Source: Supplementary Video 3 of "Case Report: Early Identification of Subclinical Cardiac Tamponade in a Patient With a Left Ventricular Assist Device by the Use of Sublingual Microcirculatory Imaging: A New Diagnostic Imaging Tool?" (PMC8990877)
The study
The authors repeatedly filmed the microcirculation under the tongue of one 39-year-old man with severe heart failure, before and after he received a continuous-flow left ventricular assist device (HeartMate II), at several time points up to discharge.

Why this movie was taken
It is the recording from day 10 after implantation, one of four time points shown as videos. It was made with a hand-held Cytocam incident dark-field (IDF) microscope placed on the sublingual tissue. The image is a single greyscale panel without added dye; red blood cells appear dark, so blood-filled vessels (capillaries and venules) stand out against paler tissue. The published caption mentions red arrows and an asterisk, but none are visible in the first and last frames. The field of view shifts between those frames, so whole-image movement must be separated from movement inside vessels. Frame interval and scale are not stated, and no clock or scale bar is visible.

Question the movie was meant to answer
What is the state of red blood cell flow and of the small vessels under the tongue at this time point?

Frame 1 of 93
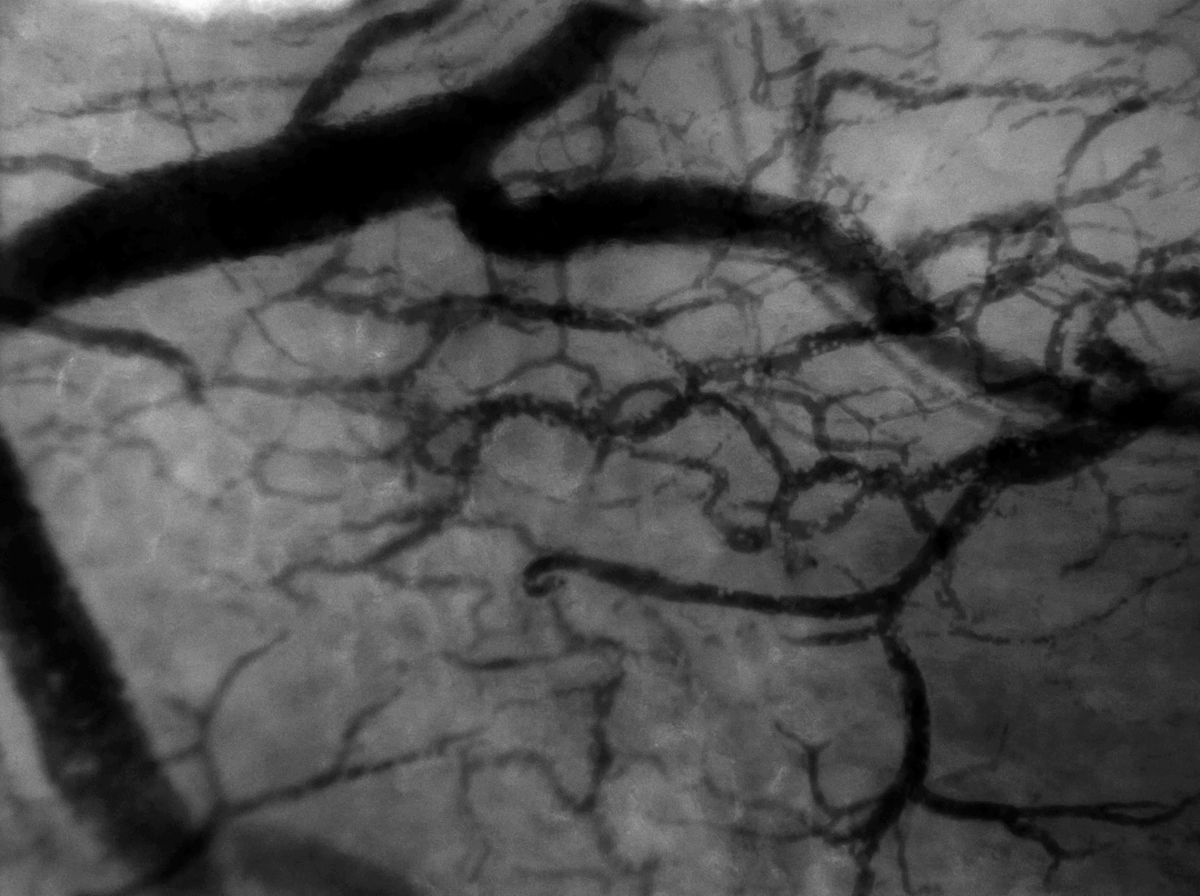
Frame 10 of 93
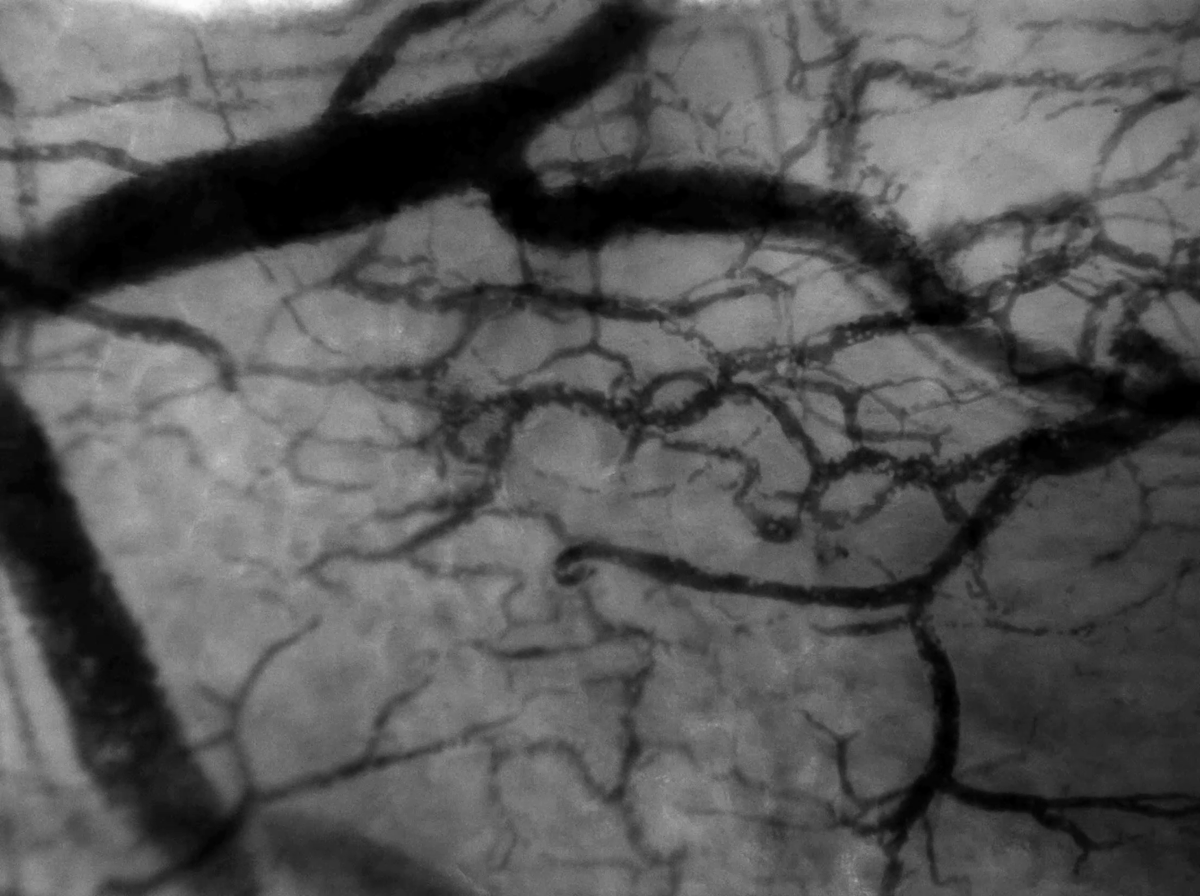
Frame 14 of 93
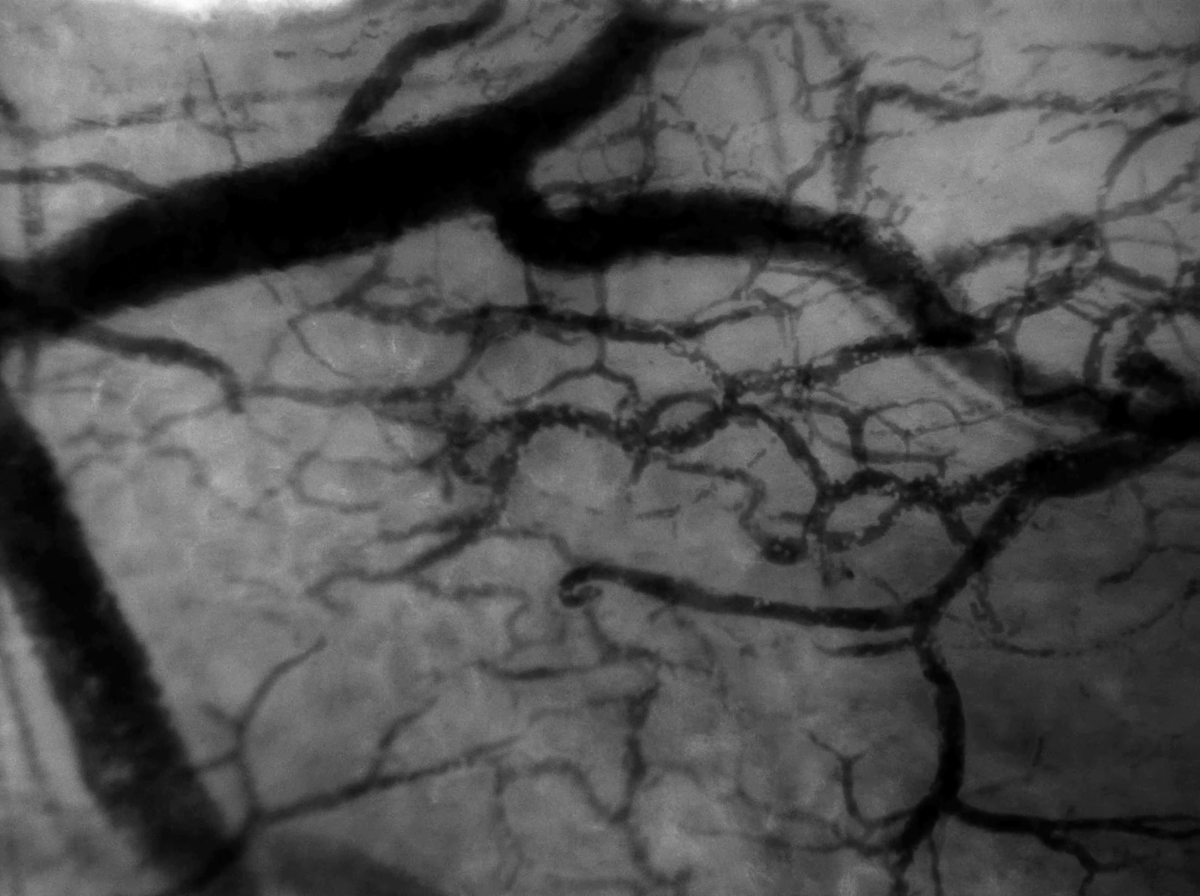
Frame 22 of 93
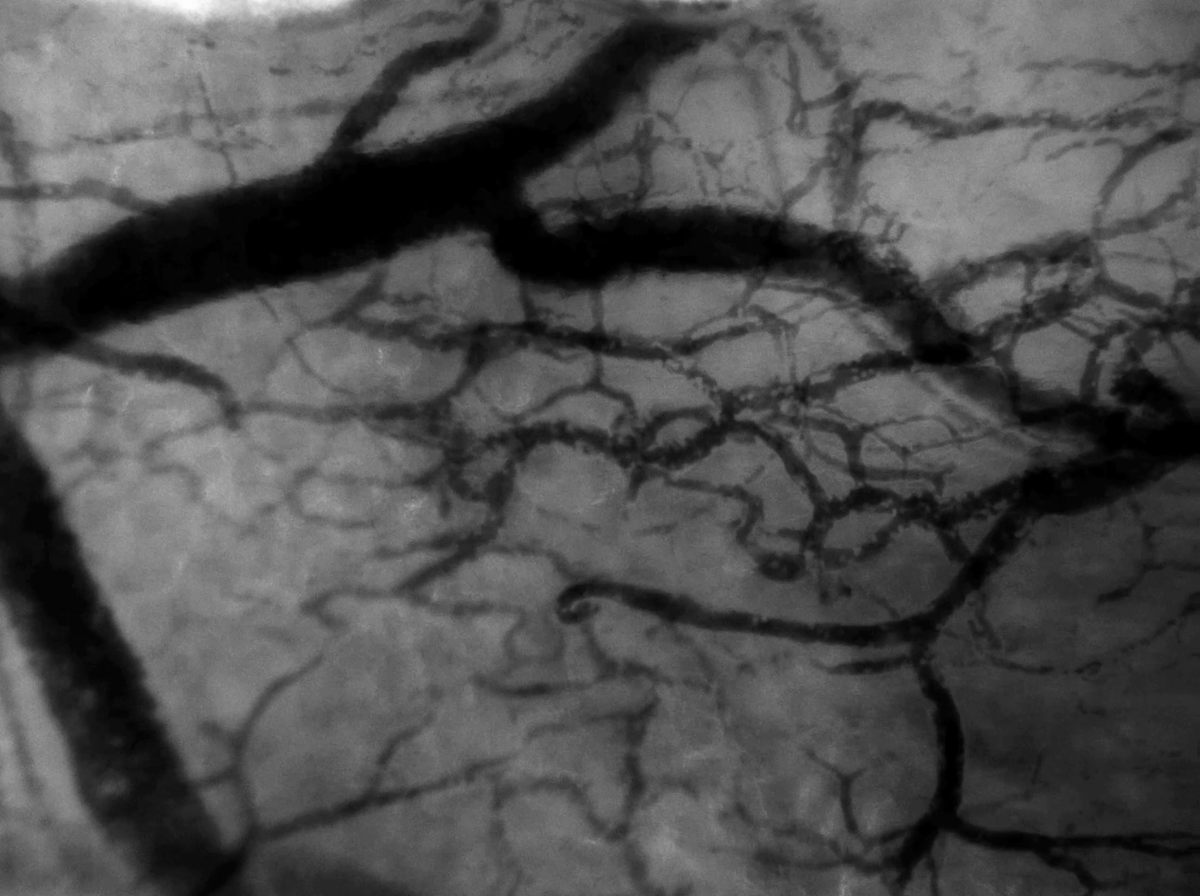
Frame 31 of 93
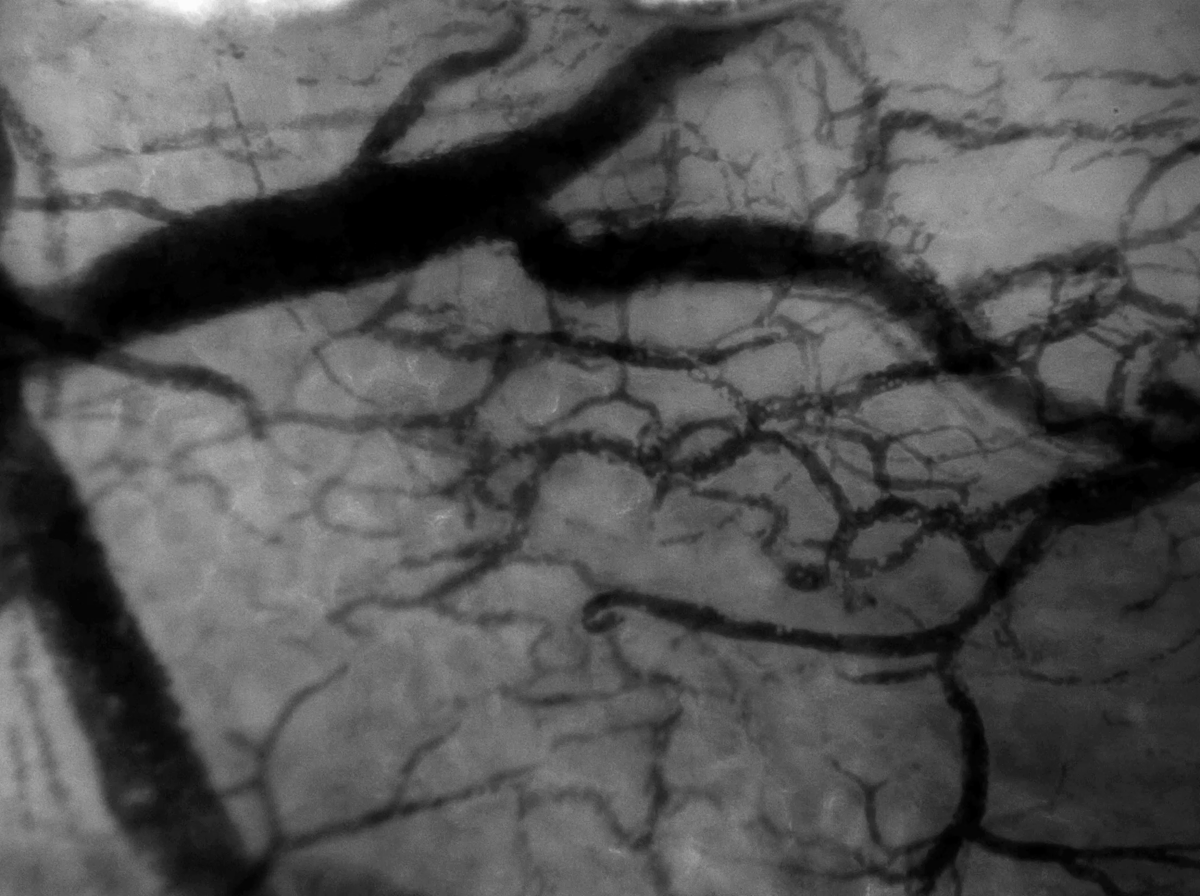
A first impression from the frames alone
The creep and reversal of red cells in the one vessel with visible flow broadly mirror the direction of the tissue slide. My notes have cells creeping toward the confluence in frames 1-43, pausing around 13-17, quickening near 31, surging back in 51-59, standing nearly still in 62-70 and moving toward the confluence again in 71-73 and 86-93. Across the contact sheets, the network slides away from the confluence edge of the field until about frame 47, almost stops around 10-22, moves fastest around 24-32, slides back between about 48 and 62, nearly rests, and then slides forward again, fastest at 86-90. By eye, these histories match in several phases, with red cell movement opposite to tissue movement. The match is imperfect: the cells run back at 43-47 before the slide reverses, and they creep toward the confluence at 79-82 while tissue slides back. If real, the to-and-fro motion could be blood pumped by probe traction or compression, or relative shear or parallax between a vessel and capillaries at different depths. Either would remove the only direct evidence of spontaneous, pump-driven flow and weaken my earlier statement that reversals do not simply follow the slide.

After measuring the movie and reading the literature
Blood in one vessel mirrors the tissue slide
In a film under a patient's tongue read by its authors as stalled blood, cells in one thin vessel run back and forth mostly opposite to, and about two frames behind, the sideways slide of the tissue; three other vessels also reverse but do not clearly follow the slide, so the cause, probe or body movement, stays open.

What cannot be tested comes first. No contact force, clock, pressure trace or stationary-probe recording exists, so cause stays open. The claim kept is narrow: in one thin vessel, red cells move mostly opposite to the tissue slide and about two frames after it. Of four to-and-fro vessels tested, only this one is significantly coupled.

I registered the movie to about half a pixel and made space-time plots. One vessel above the upper-left trunk reproduces the first reader's phases: creep towards the left confluence with a pause at frames 13-16, a burst near 30, a strong return at 51-57, rest at 62-69, then creep again. Its velocity opposes horizontal tissue velocity (r = -0.70 at a two-frame lag, p = 0.002-0.005), in both halves of the movie, with opposite signs in 55 of 64 moving steps. Bootstrapping puts the delay at two or three frames in 988 of 1000 samples. At zero lag the raw match is weak (-0.28). The slide explains 57% of the variance; a drift of about 1 px/frame persists when tissue is nearly still.

This is real flow relative to tissue: background just below the vessel is stable, and delay and slope are wrong for a camera-fixed pattern.

The reader was wrong that only one vessel flows. A left vertical vessel, a mid-field venule and the upper trunk also reverse. They count against simple probe pumping: their coupling to the slide is not significant (p 0.075, 0.76, 0.137), and the first and last slightly precede vertical tissue motion. Vessel calibre gave no sign of compression in four vessels. Another vessel creeps one way throughout.

In the pre-implant movie, 7 of 8 vessels ignore the slide. An injected coupling was detected in 2 of 3, but tissue velocity there varies five times less, so this is a partial control.

I put passive displacement by the probe at about 50%, and a common driver of blood and tissue, such as venous pulsation or tongue movement, at 38%.

The paper reports stasis, plots near-zero velocity for this day, and mentions no reversal or pressure screening; Figure 3 is echo and CT. The quality score already rejects clips with probe-related pressure artefact, stop-start flow or reversal. Left as new is a measured delay in one vessel of one clip. It calls for caution, and does not show that stasis elsewhere in the field is false.

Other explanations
1. Common driver (heartbeat, breathing, swallowing, tongue movement) moving tissue and venous blood, about 38%. For: shared 10-frame rhythm; trunk reverses with E (r 0.69, lag 1, p 0.018) and flow in N and the trunk slightly precedes vertical tissue motion. The one calibre level that reached p < 0.05 was the upper trunk (r -0.63, three frames after E, p 0.021; 1 of 8 calibre tests). Against: no clock; at an assumed 25 frames/s the rhythm is 150/min against a reported 90/min, though the later echo screens print 196 and 115 BPM, so rate cannot decide.
2. Parallax, registration error or camera-fixed pattern, under 5%. Against: background just below E has 0.5 px residual, r 0.03 with vE; a camera-fixed pattern needs slope -1 at zero lag, measured -0.18. The strip above E registered poorly (SD 4.9 px; r -0.10 with vE), probably because of the field edge. Vessel A's small zero-lag match (0.6 px/frame, r -0.85) may be such an error.
3. Chance agreement of slow wandering signals, about 7%. For: few slow swings, several correlates tried, 1 of 4 vessels. Against: surrogate tests, both halves.

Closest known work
Nearest: PMC4722634 (opened), which reproduces the Microcirculation Image Quality Score: a clip is unacceptable for pressure with 'obvious pressure artefacts associated with probe movement, and/or flow that starts and stops, reversal of flow. Poor or changing flow in larger venules'. Same: the signs seen here. Different: a rating rule, without a measured time course linking slide and cell velocity. Left as new: a measured, delayed coupling in one vessel of one clip.
PMC2915944 (opened): probe drift, and force that stops or slows venular flow, measured separately; no reversal locked to slide in the passages read.
PMC10068634 (opened): venules are pressure sensitive and used to judge the artefact.
PMC6629784 (opened): calls for pressure measurement and artefact warnings.
PMC3750825 (not opened): raised central venous pressure and poor flow in sepsis; relevant to rival 1.

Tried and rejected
- Repeated frames: none.
- Candidates A, B, C, D, J, K, M: under 1 px/frame, histories do not match.
- Compression through vessel calibre change: 0 of 4 vessels.
- Focus and brightness: weak (r -0.26; 0.44).
- Local strain: largely field position.
- Vertical tissue motion for E: not significant (p 0.14), although zero-lag raw r is -0.46.
- Network-wide pumping by the slide: not supported, 1 of 4.
- Automated skeleton tracking: missed E, low match in fast vessels; little weight. F after frame 82 is unreliable.
- Absolute speeds: not given, scale and frame rate unstated.

